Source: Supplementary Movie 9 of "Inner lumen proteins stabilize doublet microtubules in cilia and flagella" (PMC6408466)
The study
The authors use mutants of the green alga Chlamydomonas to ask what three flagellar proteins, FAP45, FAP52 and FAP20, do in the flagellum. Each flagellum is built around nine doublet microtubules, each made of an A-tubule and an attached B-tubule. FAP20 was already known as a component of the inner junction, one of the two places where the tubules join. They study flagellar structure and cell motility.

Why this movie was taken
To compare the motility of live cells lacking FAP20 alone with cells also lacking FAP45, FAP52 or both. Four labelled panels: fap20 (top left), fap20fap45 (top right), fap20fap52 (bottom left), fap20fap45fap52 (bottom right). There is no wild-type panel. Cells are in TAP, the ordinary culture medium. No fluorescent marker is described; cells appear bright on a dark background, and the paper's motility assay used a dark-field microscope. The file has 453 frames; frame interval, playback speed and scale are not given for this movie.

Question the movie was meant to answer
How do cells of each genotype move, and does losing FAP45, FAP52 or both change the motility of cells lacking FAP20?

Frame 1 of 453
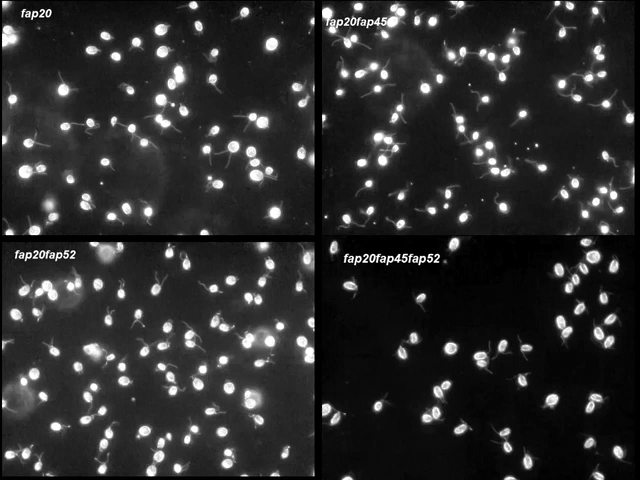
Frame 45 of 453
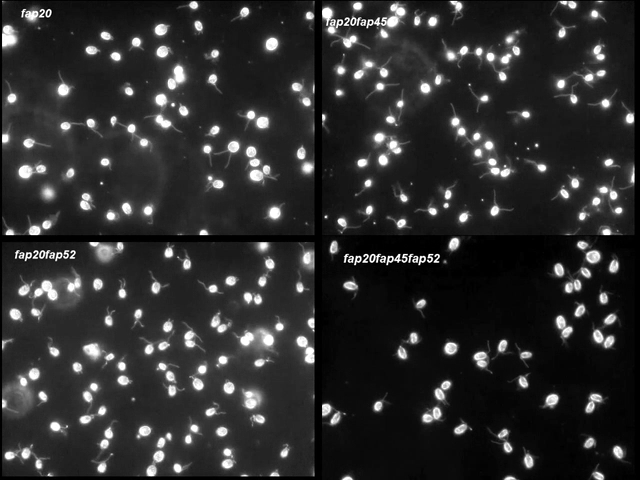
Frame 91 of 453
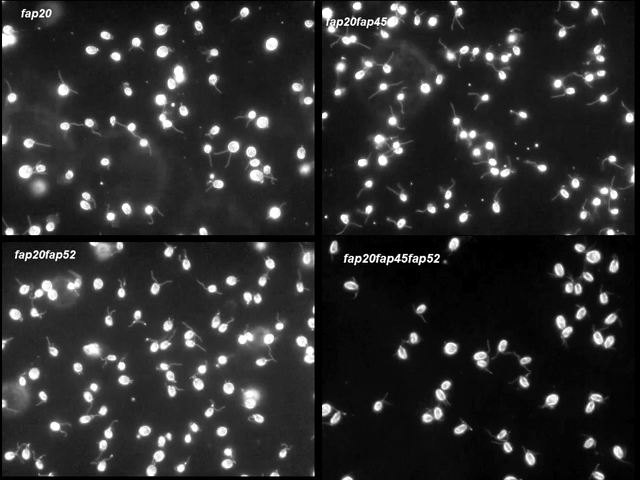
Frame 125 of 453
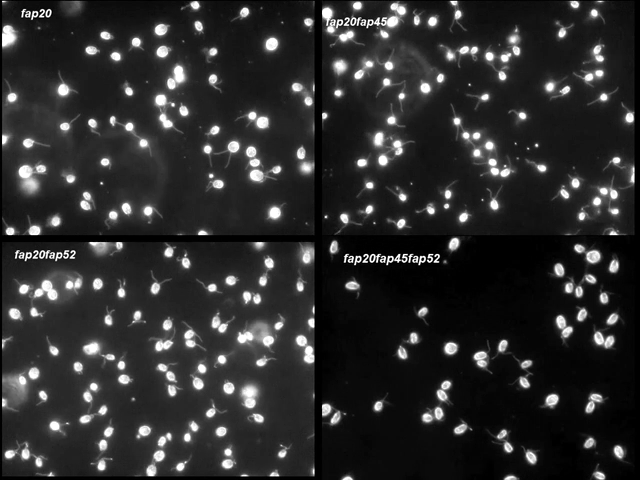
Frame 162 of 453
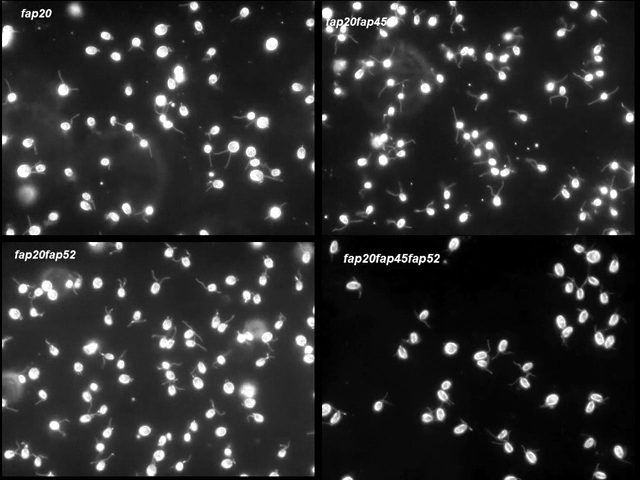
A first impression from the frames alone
A cell with almost no visible beat creeps about two body lengths and settles beside a pair. Frames show a smooth downward approach with no rocking, ending in a row of three closely spaced bodies, while many other cells of the strain stay put. The triple mutant has the least rocking of all strains, so this movement is separated from beating. Gliding needs doublets as tracks for IFT but not axonemal dynein beating. Inference: if this is gliding, severely weakened B-tubules still carry enough transport to move a cell. Since anterograde trains are reported to use B-tubules and retrograde trains A-tubules, and gliding uses retrograde dynein, selective B-tubule damage might spare gliding.

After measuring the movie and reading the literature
One paralysed mutant cell creeps; gliding unproven
One barely beating triple-mutant alga creeps smoothly for about 3.7 of its own body lengths with a flagellum in front, which could be ordinary surface gliding or slow fluid drift, and this movie cannot decide between them.

What this movie cannot supply comes first: it has no IFT marker, scale, frame interval, flow tracer or dead-cell control. Gliding, the first reader's idea, could not be tested directly.

The movement itself is real. One triple-mutant cell travels 40.7 px on a straight path, about 3.7 of its own body lengths, without reversing, while neighbours at its end point shift less than 0.1 px. It goes nearly twice as far as described and is still moving at the end. It is one of 8 of 38 tracked cells that move more than 2 px, and one of 3 that move more than 20 px. Its flagella are quieter than the median of the other strains, but livelier than most cells of its own panel.

Two causes remain. In gliding, motors inside an adhered flagellum pull the cell toward that flagellum's tip. The long flagellum does point forward, within 24 degrees of travel at 16 of 16 time points. After frame 240 the cell keeps going at 0.088 px/frame while 7 of 7 other movers have low row speeds, and one mover goes the opposite way. Uniform flow does not easily give that.

Flow has evidence too. Velocity fluctuations of the cell match 6 of 7 other movers on each axis, far apart in the field. Self-propelled cells should not do this, so some shared disturbance, probably fluid, is present. The same test finds little in the other three panels, where an injected signal would have been detected. The three largest movers slow together early, and one goes largely body-first. Movers 2 and 3 met neighbours, which may be why they stopped. But the shared fluctuation adds up to only 0.85 px on the row axis against a 40 px drift, and nearly tethered cells share it weakly. It shows rocking; it does not show that flow carried the cell. A steady flow remains possible.

I therefore put gliding at 47% and passive flow at 38%, a reversal of my first weighting after these checks. Neither is established.

The paper calls the strain essentially paralysed and returned no passage on gliding. Fig. 6 shows length and cross-sections only. Paralysed cells are known to glide by retrograde IFT dynein (PMC3679542), and retrograde trains are reported on A-tubules (PMC11770126). Only the genotype would be new, from one cell. That damaged B-tubules spare gliding is speculation here, since this cell's doublets were never imaged. Beads and deflagellated cells in the same chamber, with IFT imaging, would settle it.

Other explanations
1. Passive carriage by residual flow (about 38%, inferred). For: the shared fluctuations (mean pair r 0.31 and 0.36 among 8 movers; shuffled limits 0.068, 0.062), 6 of 8 net directions between 4 and 82 degrees, common early slowing, body-first mover. Movers 2 and 3 may have stopped later only because they hit neighbours. Against: the fluctuation explains 0.85 of about 40 px; one mover goes opposite and another at 140 degrees; direction bias not significant (p about 0.06). Some of 7 nearly tethered cells share it weakly (r 0.00 to 0.37 rows, -0.03 to 0.66 columns), so it shows rocking, not carriage.
2. Weak residual beating or twitching (about 10%). For: flagellar activity at 80th percentile of the panel. Against: straight path, no reversals.
3. Stage drift, codec jitter, tracking error (<3%). Still cells are fixed. An injected common motion of 0.012 px/frame would be seen in the other panels (mean r 0.12-0.33, against observed -0.003 to 0.038). Against this exclusion: fap20fap52 rows 0.021 just exceeds its shuffled limit 0.019, and triple/fap20fap45 common mode r 0.27 in rows.
4. Pulling by the neighbouring pair (<2%): no visible link.

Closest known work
PMC3679542 (opened), nearest: paralysed pf18 cells glide by retrograde IFT dynein, flagellum leading; uniflagellate 1.49 um/s, biflagellate 0.86 um/s; starts follow paused trains. Same: movement without beating, flagellum leading. Differs: IFT imaged, calibrated, not an inner-junction mutant. Left as new: only the genotype, if it is gliding.
PMC11770126 (opened): retrograde trains on A-tubules, anterograde on B-tubules; no inner-junction mutant in passages read.
PMC12706001 (opened): dynein-2 prefers A-tubules; biochemistry and simulation, no gliding in passages read.
PMC12021028 (opened): gliding persists without FMG1; imposed flow detaches adhered cells. Different genes.
PMC6408466 (source, opened): the strain and movie, no gliding passage.

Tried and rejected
My first reading, flow as main driver (60%, artefact), was withdrawn: the shared fluctuation sums to 0.85 px on the row axis, and the cell keeps moving late when 7 of 7 others are slow. Also corrected: the shared signal peaks at lag -1 frame, near zero rather than exactly zero. Direction bias was rejected as evidence of flow: the other three panels show bias too (resultants 0.78, 0.46, 0.64 against 0.59) without comparable shared fluctuation. Stage drift and duplicate frames rejected. No free-particle tracer found. Movies 1, 3, 4 gave no common mode (pair r -0.06 to 0.06), but have other strains and mostly swimming or stuck cells. Physical speed not given: scale and interval unknown.

